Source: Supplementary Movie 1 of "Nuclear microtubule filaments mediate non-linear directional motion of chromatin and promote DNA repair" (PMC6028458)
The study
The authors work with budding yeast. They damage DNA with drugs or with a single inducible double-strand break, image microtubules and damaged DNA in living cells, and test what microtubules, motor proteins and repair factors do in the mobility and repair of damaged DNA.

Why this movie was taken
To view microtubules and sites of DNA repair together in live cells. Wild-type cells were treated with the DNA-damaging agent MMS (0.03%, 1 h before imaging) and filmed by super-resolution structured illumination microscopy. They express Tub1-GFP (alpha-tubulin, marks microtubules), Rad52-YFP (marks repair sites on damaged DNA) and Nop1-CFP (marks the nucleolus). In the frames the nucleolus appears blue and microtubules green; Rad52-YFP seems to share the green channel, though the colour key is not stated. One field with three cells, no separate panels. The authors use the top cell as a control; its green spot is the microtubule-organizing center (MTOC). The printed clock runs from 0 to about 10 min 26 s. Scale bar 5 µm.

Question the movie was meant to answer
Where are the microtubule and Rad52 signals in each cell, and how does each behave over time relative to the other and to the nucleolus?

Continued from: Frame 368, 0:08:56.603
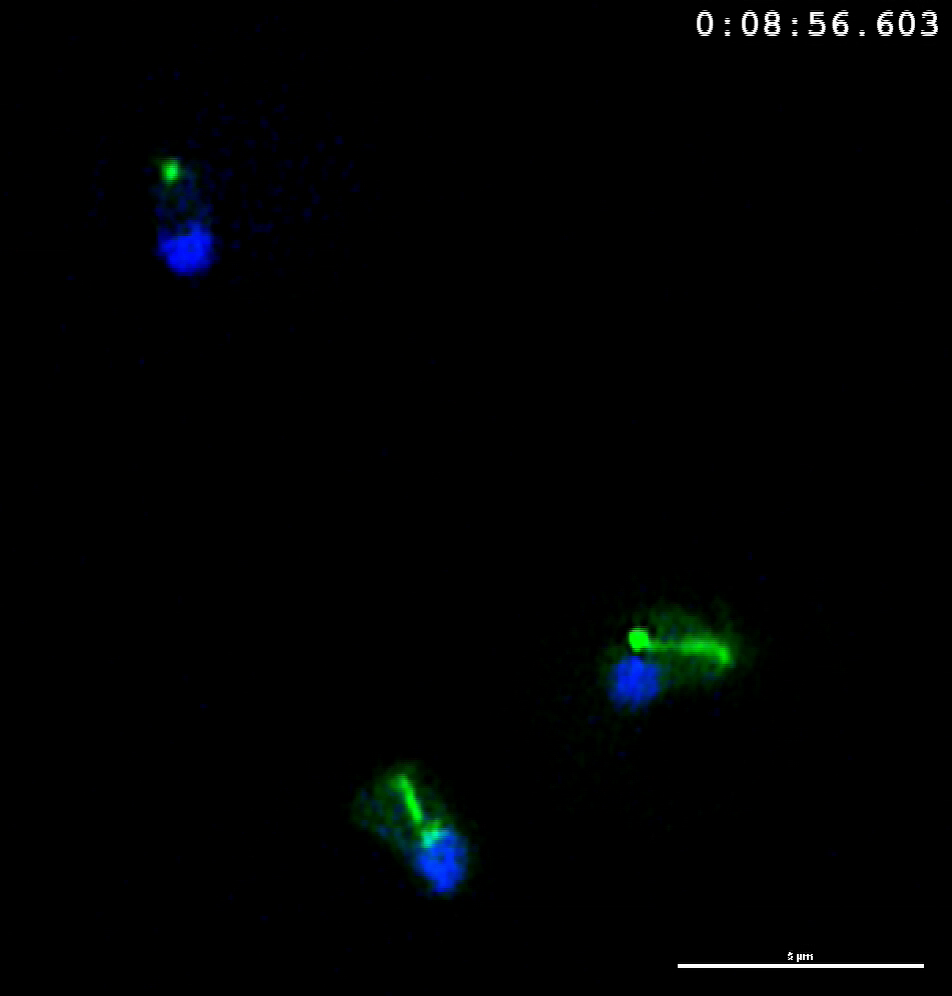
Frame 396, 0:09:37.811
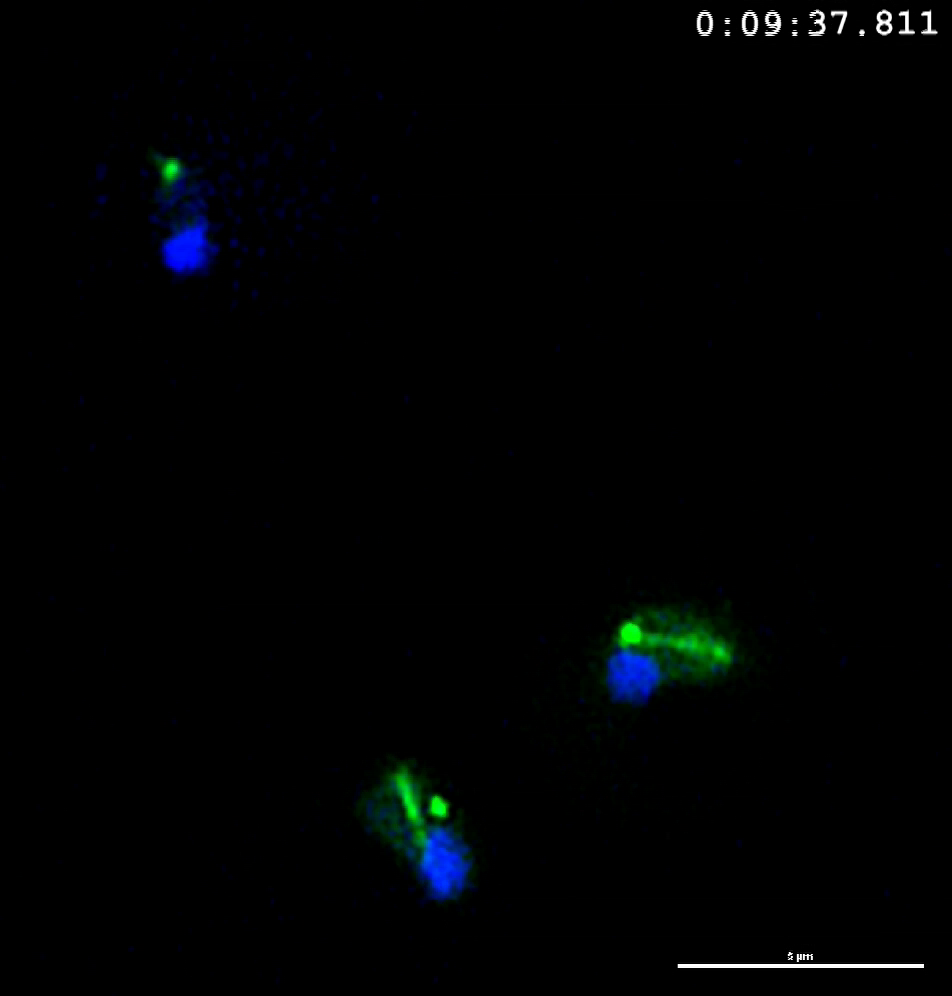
The probable Rad52 foci in the two damaged nuclei now behave differently: one keeps company with the microtubule end, the other leaves it. In the right-hand cell, the focus blurs to a diffuse patch at 557 s and is compact again at almost the same place by 564 s, most likely a brief loss of focus. The roughly 2 µm filament points at it throughout and usually reaches it. Focus and nucleolus both shift only 0.1–0.2 µm, so the pair looks tethered or jointly confined at the nuclear edge, not transported.

In the lower cell, the patch merges with the filament's tip at 543–550 s, then a compact focus emerges beside it at 557 s. By 564 s it has moved about 0.45 µm toward the MTOC side, where it stays, about 0.5 µm off the filament. The nucleolus and MTOC end hold still, and the microtubule still reaches the nucleolus as a faint strand. Release after transient contact fits, but unassisted diffusion could cover that distance.

The control MTOC is unchanged.

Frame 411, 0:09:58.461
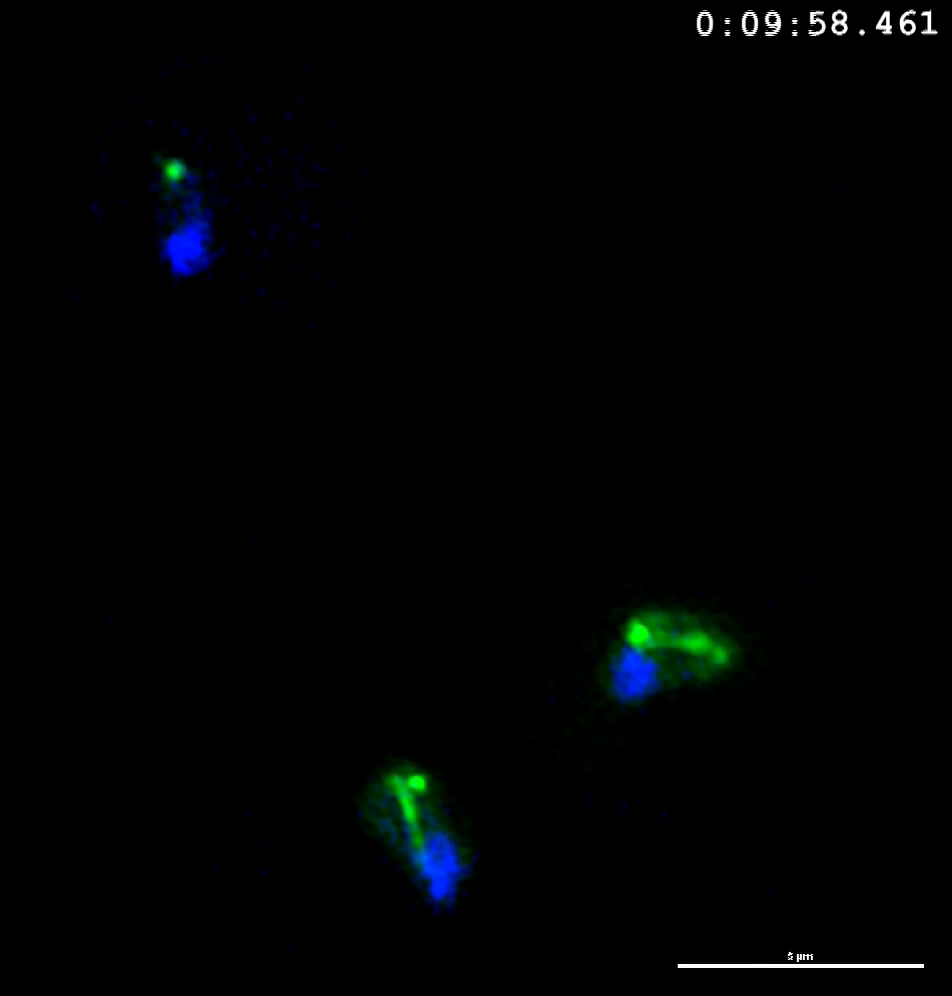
The lower cell's probable Rad52 focus returns toward the MTOC end of its microtubule, where it had made contact early in the movie. It hardly moves until 585 s, then advances about 0.35 µm by 592 s and 0.25 µm more by 598 s, ending about 0.3 µm from the filament's end with their edges touching. The nucleolus and MTOC end shift only about 0.1 µm, so nuclear motion does not account for this. In other work the minus-end motor Kar3 is needed for a DIM to capture a break, yet the captured break then travels away from the MTOC, toward nuclear pores (PMC7000754); this focus moves the opposite way. It also travels beside the filament rather than on it. Diffusion or a swing along the envelope is therefore at least as likely as motor transport, and other breaks in yeast keep their mobility when microtubules are removed (PMC6415866). Its lobed shape at 592 s is probably movement during acquisition.

In the right-hand cell, the focus stays at the nucleolar edge, shifting about 0.15 µm toward the filament. The connecting microtubule strand becomes clearer and mostly continuous, strengthening the case for a sustained end contact, still without transport. The control MTOC is unchanged.

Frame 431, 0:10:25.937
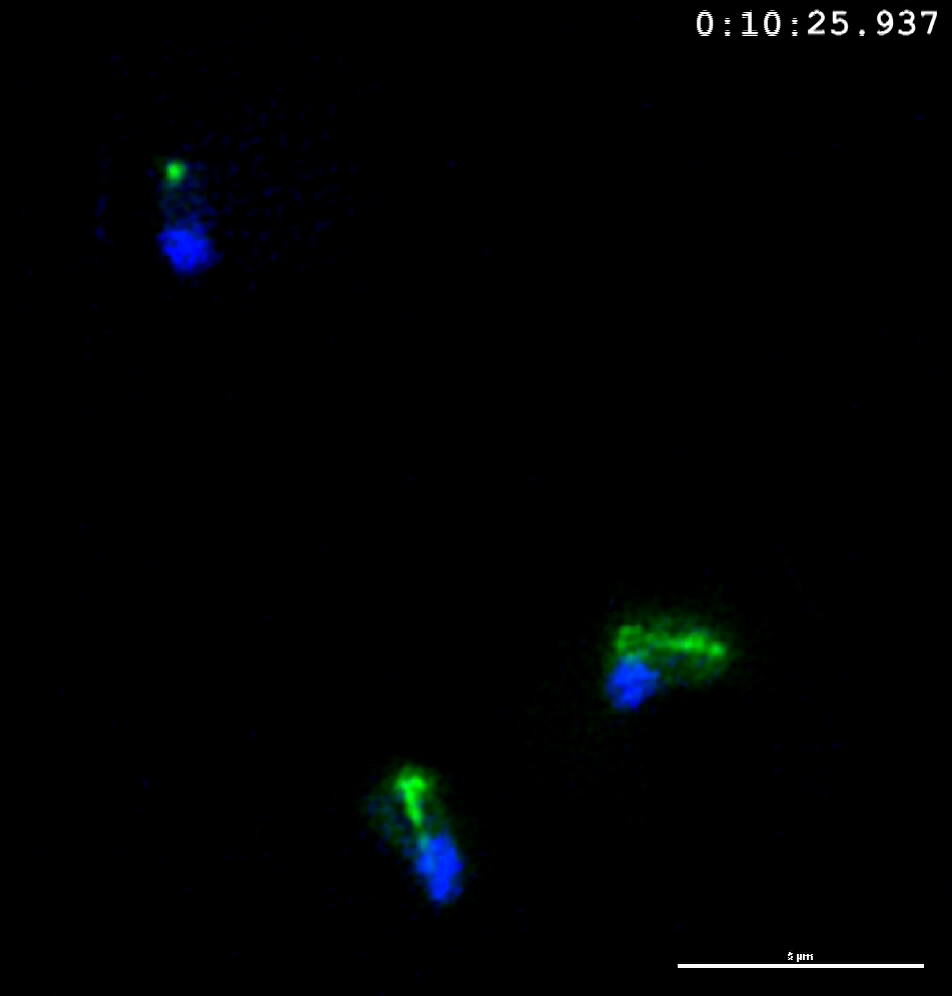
The lower cell's probable Rad52 focus and microtubule come together at the MTOC end, and this time the microtubule does most of the moving. The focus stays within about 0.1 µm, dims and becomes bridged to the filament at 612 s. By 626 s both form one bright cap, the filament end having shifted about 0.25 µm toward the focus while the nucleolus holds still. Capture is possible, but pivoting into overlap would look the same, and no further minus-end transport is evident.

In the right-hand cell, the end contact breaks and re-forms. At 605 s the strand disappears as the focus moves 0.2 µm away from the nucleolus; at 612–619 s the focus returns and a straight strand reaches it. This supports a renewable link and tempers my "sustained" contact. By 626 s only diffuse, branched signal remains there, probably defocus, while the filament persists.

The control ends as it began, with tubulin confined to a steady MTOC and no Rad52 focus.

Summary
In budding yeast, microtubules grow from an MTOC embedded in the closed nuclear envelope. After MMS, the two lower nuclei each hold a microtubule filament about 1–2.5 µm long, running from a probable MTOC toward the Nop1-marked nucleolus. These are most likely DNA damage-inducible intranuclear microtubules, or DIMs (PMC7000754). They last the whole movie, pivoting, bending and changing visible length, mostly in a thin outer part, while the top cell's tubulin stays essentially at its MTOC.

Probable Rad52 foci move separately from the filaments. In the right-hand cell, a focus moves along the nuclear rim to the nucleolus (63–98 s), overlaps the filament (104 s), and stays off it at 118–209 s. It possibly meets it mid-length (366–395 s), then stays at its nucleolar end, with small separations (485–619 s). In the lower cell, a focus touches and leaves the MTOC end (98–202 s), lies by the nucleolus (292–299 s), stays beside the filament while crossing the imaged plane (331–402 s), contacts the tip (about 485–550 s), and merges with the MTOC end by 626 s. Transient capture and release is plausible, but sustained transport was not visible.

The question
The movie answers partly. Microtubule positions are clear: a single MTOC spot in the control, and a filament running toward the nucleolus in the other cells (0, 139, 243, 450 and 626 s). Probable Rad52 foci appear only in the filament-bearing cells. They are mobile, often near the nuclear edge, and alternate between separation (139 s right; 202 and 360 s lower) and contact (485–619 s right; 174, 550 and 626 s lower). Neither partner stays with the nucleolus throughout, though both meet its edge repeatedly.

Contact itself remains uncertain. In the right-hand cell the focus lies within 0.3 µm of the filament's line in 4 of 21 sightings up to 209 s but in all 20 from 485 to 619 s. In the lower cell the share is about 40%, no more than the 50% expected for random positions in the nuclear outline. Rad52 and tubulin seem to share a channel, foci leave focus, overlap in depth can mimic binding, and brightness shifts in all cells after the 32-s gap at 299 s. Whether microtubules move the foci is not shown.

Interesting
1. Foci repeatedly meet the filament ends, at the nucleolar tip in both cells and the MTOC end in the lower one. Microtubule ends may capture damaged DNA. In other work, Kar3-dependent movement carries captured breaks along DIMs away from the MTOC to nuclear pores (PMC7000754), so the lower focus's late approach to the MTOC (585–598 s) does not match, while the right-hand focus's long stay at the far tip could. Confidence is moderate for the right-hand contact, low for the lower. Test with spectrally separate tags and fast 3D imaging, comparing contact and mobility with randomised positions, nocodazole and *kar3* mutants.

2. The right-hand MTOC end swings (125–139 s; 508–537 s) while the focus barely moves, and microtubules fan outward from that end. Cytoplasmic forces may move the pole without dragging damaged DNA. Confidence is moderate for the uncoupled motion, low for the cause. Test with Spc42 and nuclear-envelope markers in *dyn1* or *kar9* mutants.

3. The control cell, in the same MMS-treated field, lacks not only a long microtubule and focus but also most of the nuclear haze. It may be in G1, when Rad52 foci are rare in other work, so cell-cycle stage could explain both differences. Confidence is low, from one cell. Test by imaging synchronised cells with bud, pole and replication markers.

